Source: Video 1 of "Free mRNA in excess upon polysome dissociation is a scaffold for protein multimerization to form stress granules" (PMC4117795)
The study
The authors work with cultured normal rat kidney (NRK) epithelial cells and ask what controls the assembly of stress granules, which are mRNA-containing, membrane-less bodies in the cytoplasm of stressed cells. They manipulate ribosome loading on mRNA, protein folding and the levels of RNA-binding proteins.

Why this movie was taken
It follows living cells during a combined drug treatment. Cells were transfected with a plasmid encoding GFP-YB-1 (0.5 µg/mL) and exposed to 10 µM VER-155008, an inhibitor of the HSP70 chaperone, plus 2.5 µg/mL puromycin, which releases ribosomes from mRNA. YB-1 is a cytoplasmic mRNA-binding protein that the paper uses as a stress granule marker; only cells with low GFP-YB-1 expression were chosen. Single panel, greyscale fluorescence: brighter means more GFP-YB-1. Images were taken every 1 min for 70 min, starting 10 min after the drugs were added; the drugs are present throughout. No clock or scale bar is visible in the two frames seen, and the scale is not stated.

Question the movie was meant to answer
Does the distribution of GFP-YB-1 in the cell change during the treatment, and if so how, when and where?

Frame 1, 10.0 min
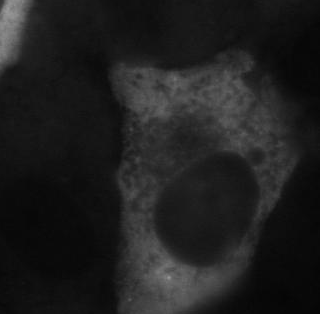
YB-1 coats mRNA in the cytoplasm, so GFP-YB-1 in this NRK cell mainly reports where messenger ribonucleoproteins are. In a growing cell most mRNAs carry ribosomes, which keep them dispersed in polysomes. When ribosomes are lost, the exposed mRNA and its binding proteins can condense into stress granules. Here puromycin ends nascent chains early and releases ribosomes, while VER-155008 blocks HSP70, which normally helps keep aggregation-prone and truncated proteins soluble. The movie asks whether the two together push mRNPs out of the dispersed state.

Ten minutes into treatment, the mRNPs are still essentially dispersed: GFP-YB-1 fills the cytoplasm as a fine mesh and is largely excluded from the oval nucleus, as expected for a mostly cytoplasmic mRNA-binding protein. Small dark gaps in the mesh are probably organelles, and the round one beside the nucleus a vacuole or large vesicle. The dimmer zone on one side of the nucleus is probably crowded with Golgi and other membranes that exclude mRNPs. One small bright dot, on the opposite side of the nucleus, and a few fainter ones near it, along the lateral margin and by the edge farthest from the nucleus could be early granules or P-bodies, in which YB-1 has also been reported; one frame cannot tell. There is no widespread granule assembly yet.

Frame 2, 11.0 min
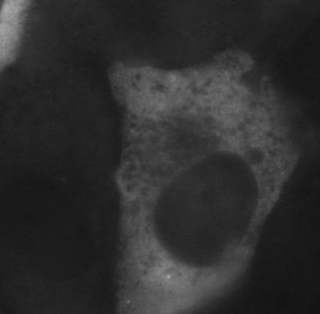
The mRNPs remain dispersed one minute later: GFP-YB-1 still forms a fine cytoplasmic mesh, and no new granules stand out from it. The nucleus looks slightly brighter, but so does the cell-free background, so this is not evidence of YB-1 entering the nucleus or of new protein.

The bright dot beside the nucleus and the fainter one nearer the cell edge are both still there, almost in place. They are therefore stable bodies rather than chance fluctuations in the mesh, and probably existed before any drug-induced assembly; whether they are P-bodies or early stress granules stays open. The small gaps in the mesh have shifted while the large round one beside the nucleus has stayed, which fits organelles moving through a still-fluid cytoplasm. Puromycin has probably already begun stripping ribosomes, but any freed mRNPs have not yet gathered into visible granules.

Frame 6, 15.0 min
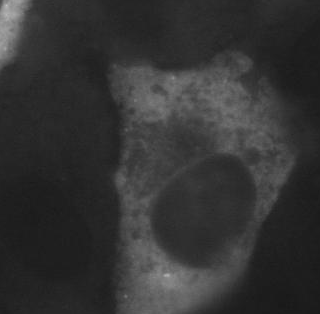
The mRNPs show no convincing new condensation by 15 min, and nearly all GFP-YB-1 is still dispersed. Faint puncta do become easier to see by the edge farthest from the nucleus, along the lateral margin and at the cell corner between 12 and 15 min. Each, however, can be traced back to a weaker spot at about the same place at 10 min, and the number of distinct puncta in the cell does not rise. They are therefore probably bodies that were already there, made clearer by small drifts in focus or by modest extra recruitment of YB-1.

The original bright body beside the nucleus now looks elongated, which could mean two bodies lying together or movement during the exposure. It and its fainter partner have otherwise barely moved.

If ribosome-free mRNAs are beginning to stick together, their clusters are still too small to stand out from the mesh or to thin the surrounding cytoplasm. Whether the few visible bodies owe anything to the drugs cannot be told without an untreated cell. YB-1 stays excluded from the nucleus.

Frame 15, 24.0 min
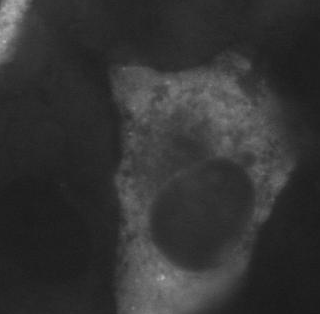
Nearly all the mRNPs stay dispersed 24 min into treatment, so any condensation into granules is still slow and local. GFP-YB-1 keeps its cytoplasmic mesh, with no general thinning that would show large-scale recruitment into granules, and it remains excluded from the nucleus.

The few small bodies mostly persist rather than multiply. Those by the edge farthest from the nucleus and at the nearby cell corner are still there, having shifted slightly, and the corner one has been clearer since about 18 min. Puncta along the lateral margin brighten and fade near the same places. At most two or three distinct puncta have been added since 15 min, too few to separate slow nucleation from bodies drifting into focus. The bright body beside the nucleus now has close small neighbours, which favours several bodies lying together over blur from movement. Whether they are gathering or splitting is unclear.

Organelles continue to rearrange, since the gaps in the mesh change shape while the round vacuole stays by the nucleus. In other work puromycin acts on ribosomes within minutes, so this lag probably reflects slow mRNP clustering, or misfolded proteins building up while HSP70 is blocked.

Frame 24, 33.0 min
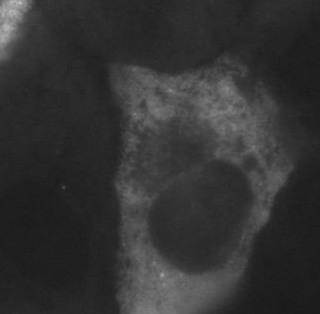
The mRNPs still have not condensed on a large scale at 33 min: GFP-YB-1 keeps its cytoplasmic mesh, without the thinning that large granules would cause by drawing YB-1 in, and stays excluded from the nucleus.

Small bodies change in visibility but do not accumulate, so there is still no sign of steady nucleation. One bright punctum appears at the border of the dim perinuclear zone by 27 min, remains near there through 30 min, and is no longer distinct at 32 min. It may have dissolved, or simply moved out of focus. The far-edge speck fades from about 26 min and one is distinct there again from 31 min, close to where it was, which favours movement in and out of focus over dissolution and renewal. A speck inside the lateral margin is also distinct at 33 min, while the corner one has weakened. The body beside the nucleus persists, now more compact with fainter neighbours, so fusion remains possible but unproven.

Any new mRNP clusters are therefore probably still too small or weakly bound to grow, even though puromycin has presumably released many ribosomes. The shifting gaps in the mesh show that organelles still move.

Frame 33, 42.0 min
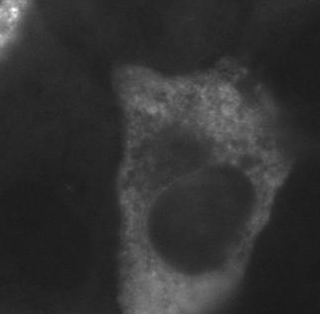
The mRNPs may be starting to gather more coarsely, though most GFP-YB-1 is still dispersed at 42 min. In the cytoplasm between the nucleus and the far edge, the fine mesh looks grainier from about 39 min, with small brighter patches by 42 min and modestly more small spots than at 33 min. They lack the sharp outlines of mature granules, so they could be loose mRNP clusters or cytoplasm squeezed between organelles.

The brighter neighbouring cell changes more clearly: its cytoplasm begins to clump at about 39 min and has distinct bright bodies by 42 min. This is not what its apparently higher YB-1 level would predict, because in other work overexpressed YB-1 inhibits stress granule assembly [PMC8464072]. Its brightness may partly reflect thickness, or its cytoplasm may simply respond sooner.

The long-lived body beside the nucleus flickers: it is weak at 34 min, distinct at 35–38 min, weak again at 39–40 min and partly recovered by 42 min. A speck outside the cell dims at about the same times, and the round vacuole loses definition. The punctum at the border of the dim zone also stands out again at 35–36 min, close to where it was at 30 min. Focus shifts are therefore a likelier cause than dissolution, and may also contribute to the new graininess. The nucleus still excludes YB-1.

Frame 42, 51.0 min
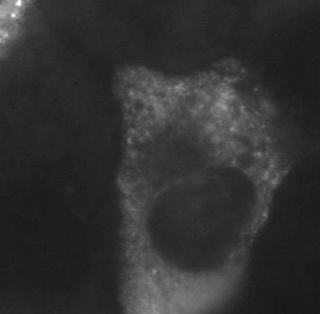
The mRNPs are now condensing into many small granules, the first widespread change in this cell. GFP-YB-1 was still mostly a mesh with soft patches through 46 min, although distinct puncta had begun to rise in number from about 42 min; from about 48 min it breaks into discrete puncta, which are clear by 50–51 min along both lateral margins and in the cytoplasm toward the far edge. The distinct puncta now number about thirty, roughly four times as many as at 40 min. Growth remains limited, since nearly all YB-1 is still diffuse between the puncta. They probably stand out best where the cytoplasm is thin, as the thick region behind the nucleus stays hazy.

Focus has shifted somewhat, as the nuclear border blurs, but puncta appear in several regions and also sharpen in the brighter neighbour, so focus alone is an unlikely cause. The graininess at 42 min was therefore probably early clustering. A body beside the nucleus is distinct again close to where the long-lived one was, so that one probably drifted and left focus rather than dissolved.

The many small foci suggest nucleation at many sites, probably by ribosome-free mRNAs, with little coalescence so far. YB-1 remains excluded from the nucleus.

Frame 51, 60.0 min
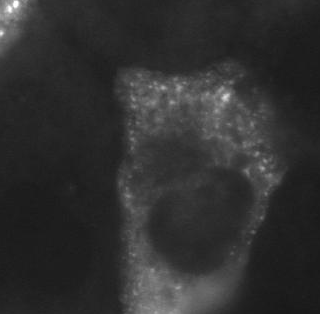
The mRNPs keep condensing, and the granules are now brighter and better separated as well as more numerous. Growth looks gradual until about 56 min and clearer from 57 to 60 min. Puncta now line one lateral margin, crowd the opposite corner beside the nucleus and stud the strip along the far edge. The soft patch near that edge sharpens in place from 56 min into a bright cluster by 60 min, probably neighbouring granules gathering or recruiting more YB-1; no individual fusion can be followed.

The dispersed pool is hardly touched: the cytoplasm between the far-edge granules and the dim perinuclear zone stays about as bright as at 51 min, and compact bodies hold only a few percent of the cell's GFP-YB-1. Growth therefore still draws on a large reserve of mRNPs. The lateral corner has drawn in slightly since about 45 min, so retraction may add to the crowding there. Puncta also emerge in part of the thick region behind the nucleus, so assembly is not confined to thin cytoplasm; there the body seen earlier beside the nucleus is still present but is now one among many. The neighbour's granules look fewer and larger, suggesting coarsening. YB-1 remains excluded from the nucleus.

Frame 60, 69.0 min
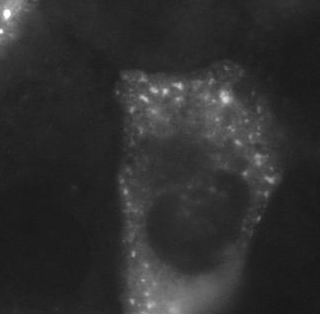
The mRNPs are now coarsening: the many small granules of 60 min are giving way to fewer, larger and brighter ones. Along the far edge, the crowded puncta sharpen by 64 min and resolve by 68–69 min into a handful of large granules, while the bright cluster there becomes one compact body with nearly twice the GFP-YB-1 it held at 60 min. A row of small puncta between that cluster and the nucleus, clear at 66 min, is likewise replaced by sparser, larger bodies. Fusion is likely, but granules may also grow by recruiting mRNPs while smaller ones dissolve. In the brighter neighbour, two adjacent granules are joined by 61 min and form one compact body by 62–65 min, the best hint of fusion.

The mesh between granules has smoothed, as if small clusters had been absorbed, but its average brightness has barely fallen, so a large diffuse pool remains. Distinct granules also appear in part of the thick region behind the nucleus.

Faint strands and a few specks have lain over part of the nucleus since about 54 min, and brighter specks from about 66 min. They are probably granules in the thin cytoplasm above or below it, rather than nuclear entry, since the uncovered part of the nucleus stays sharply dark. The long delay followed by coarsening fits mRNPs that must first nucleate, but the movie cannot separate the two drugs' roles.

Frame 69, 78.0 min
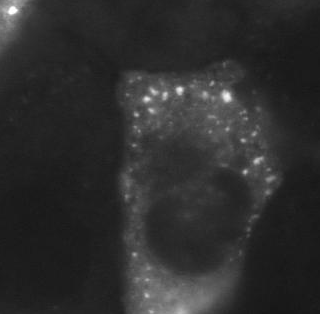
The granules keep coarsening, and one pair can now be followed closely enough to support fusion. Near the far edge, a small granule beneath a brighter one is still separate at 71 min and joined to it by 72 min. The joined body stays elongated, with a notch still visible at 76 min, and is compact at 77–78 min. At joining, its GFP-YB-1 signal and area equal the sum of the two partners, as expected if they merged; bodies merely overlapping in depth should have covered a smaller area as they lined up. Rounding over about 5 min suggests that these mRNPs can still rearrange, as in a viscous liquid. Near the nucleus, a patch of puncta at the lateral corner likewise draws together but stays irregular, so relaxation is slow or incomplete there.

Around these larger bodies the fine puncta thin out and the cytoplasm looks smoother, probably as YB-1-bound mRNPs and small clusters join established granules. The dispersed pool is nevertheless little reduced, because compact bodies still hold only about a twentieth of the cell's GFP-YB-1. The specks over the nucleus blur while the nucleus stays dark, which fits out-of-plane cytoplasm. Overall, YB-1 redistributes within the cytoplasm: a long lag, widespread assembly from about 48 min, then coarsening.

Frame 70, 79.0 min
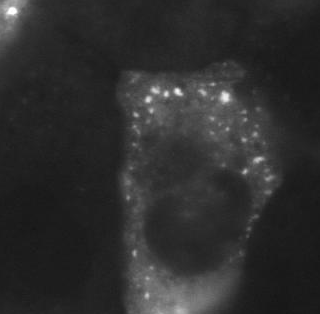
The granules persist through this last minute without a new phase of assembly. Each large body along the far edge can be matched to its counterpart at 78 min, and the biggest, near the edge's lateral end, keeps its size and brightness. These are therefore lasting mRNP assemblies, unlike the faint puncta whose visibility varied around 30 min.

Their outlines do change: the granule formed by the joined pair, compact a minute ago, now has a short tail, while two of its neighbours look rounder. Granules may be deforming or touching small neighbours, but movement or tilt could look the same. The merger still stands, because the two bodies have not separated, but its rounding is weak evidence of a liquid state when the outline is lost again within a minute. The patch at the lateral corner stays elongated, so its parts have not relaxed into one round body.

Many fine puncta and a large diffuse YB-1 pool remain, so condensation is incomplete at 79 min, and whether it has plateaued is unknown. The nucleus still excludes YB-1.

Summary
YB-1 binds mRNA, so GFP-YB-1 mainly reports where cytoplasmic mRNPs are. Ribosomes normally keep mRNAs dispersed in polysomes. Puromycin releases them and VER-155008 blocks HSP70, so exposed mRNPs, perhaps with misfolded proteins, can condense into stress granules.

From 10 to about 38 min, mRNPs stayed mostly dispersed as a fine mesh, with one long-lived body beside the nucleus and a few faint puncta, most already present at 10 min, whose visibility varied with focus and did not add up to steady nucleation. The mesh looked grainier from about 39 min and distinct puncta began to rise in number from about 42 min, probably early clustering. Many small puncta were present from about 48 min and brightened by 60 min. By 69 min fewer, larger granules dominated the far edge, and these persisted to 79 min. Fusion contributed to this coarsening, since one pair could be followed joining at 71–72 min with its signal conserved; recruitment of dispersed YB-1 also contributed, because granules kept gaining signal, and small granules may have dissolved. Compact bodies held only about a twentieth of the cell's GFP-YB-1 late on, up from about a hundredth, so the diffuse pool was barely reduced and condensation was incomplete. The nucleus stayed largely free of YB-1.

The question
Yes, GFP-YB-1 redistributes within the cytoplasm, from a diffuse mesh to discrete granules. The movie shows this clearly: compare 10 and 24 min (dispersed), 42 min (grainy), 50–51 min (many puncta), and 69 and 79 min (large granules). Assembly is widespread from about 48 min, strongest toward the far edge and along the lateral margins, with no visible nuclear entry.

The movie answers why only partly. It has no untreated or single-drug cell, so it cannot show that both drugs are needed. It follows one low-expressing cell plus part of a neighbour, and YB-1 alone does not prove that every body is a stress granule. The paper's companion movie helps: in a cell treated the same way for 2 h, most large granules are lost by about 35–45 min after cycloheximide is added and YB-1 is back in a mesh by an hour. Granules there are reversible, which fits mRNPs that can return to polysomes better than permanent protein aggregates.

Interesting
1. The neighbour, about twice as bright, formed clumps from about 39 min, before the main cell's widespread puncta, and had one or two large granules by 69–79 min. This is unexpected, because overexpressed YB-1 inhibits stress granule assembly in other work [PMC8464072]. It may be thick rather than high-expressing, or still below an inhibitory level. Confidence is low, from one partly visible cell; plot onset time against GFP level per volume in many cells, and include endogenously tagged YB-1.

2. The dim zone beside the nucleus stayed almost free of granules, while large ones formed toward the far edge. In other cells growing stress granules are carried along microtubules toward the nucleus [PMC3132543], so this pattern is unusual. The dim zone also holds only about half as much dispersed YB-1, so membranes may simply leave too few mRNPs there. The pattern is fairly clear in this cell, but its cause is a guess; co-label Golgi, ER and microtubules, and repeat with nocodazole.

3. The joined pair became compact in about 5 min but lost its round outline again at 79 min, and the lateral-corner patch was still elongated after some 10 min. With HSP70 blocked, granules may relax slowly or differ in fluidity. Confidence is low, because tilt or overlap in depth could look similar; use fast 3D imaging and FRAP, with and without VER-155008.

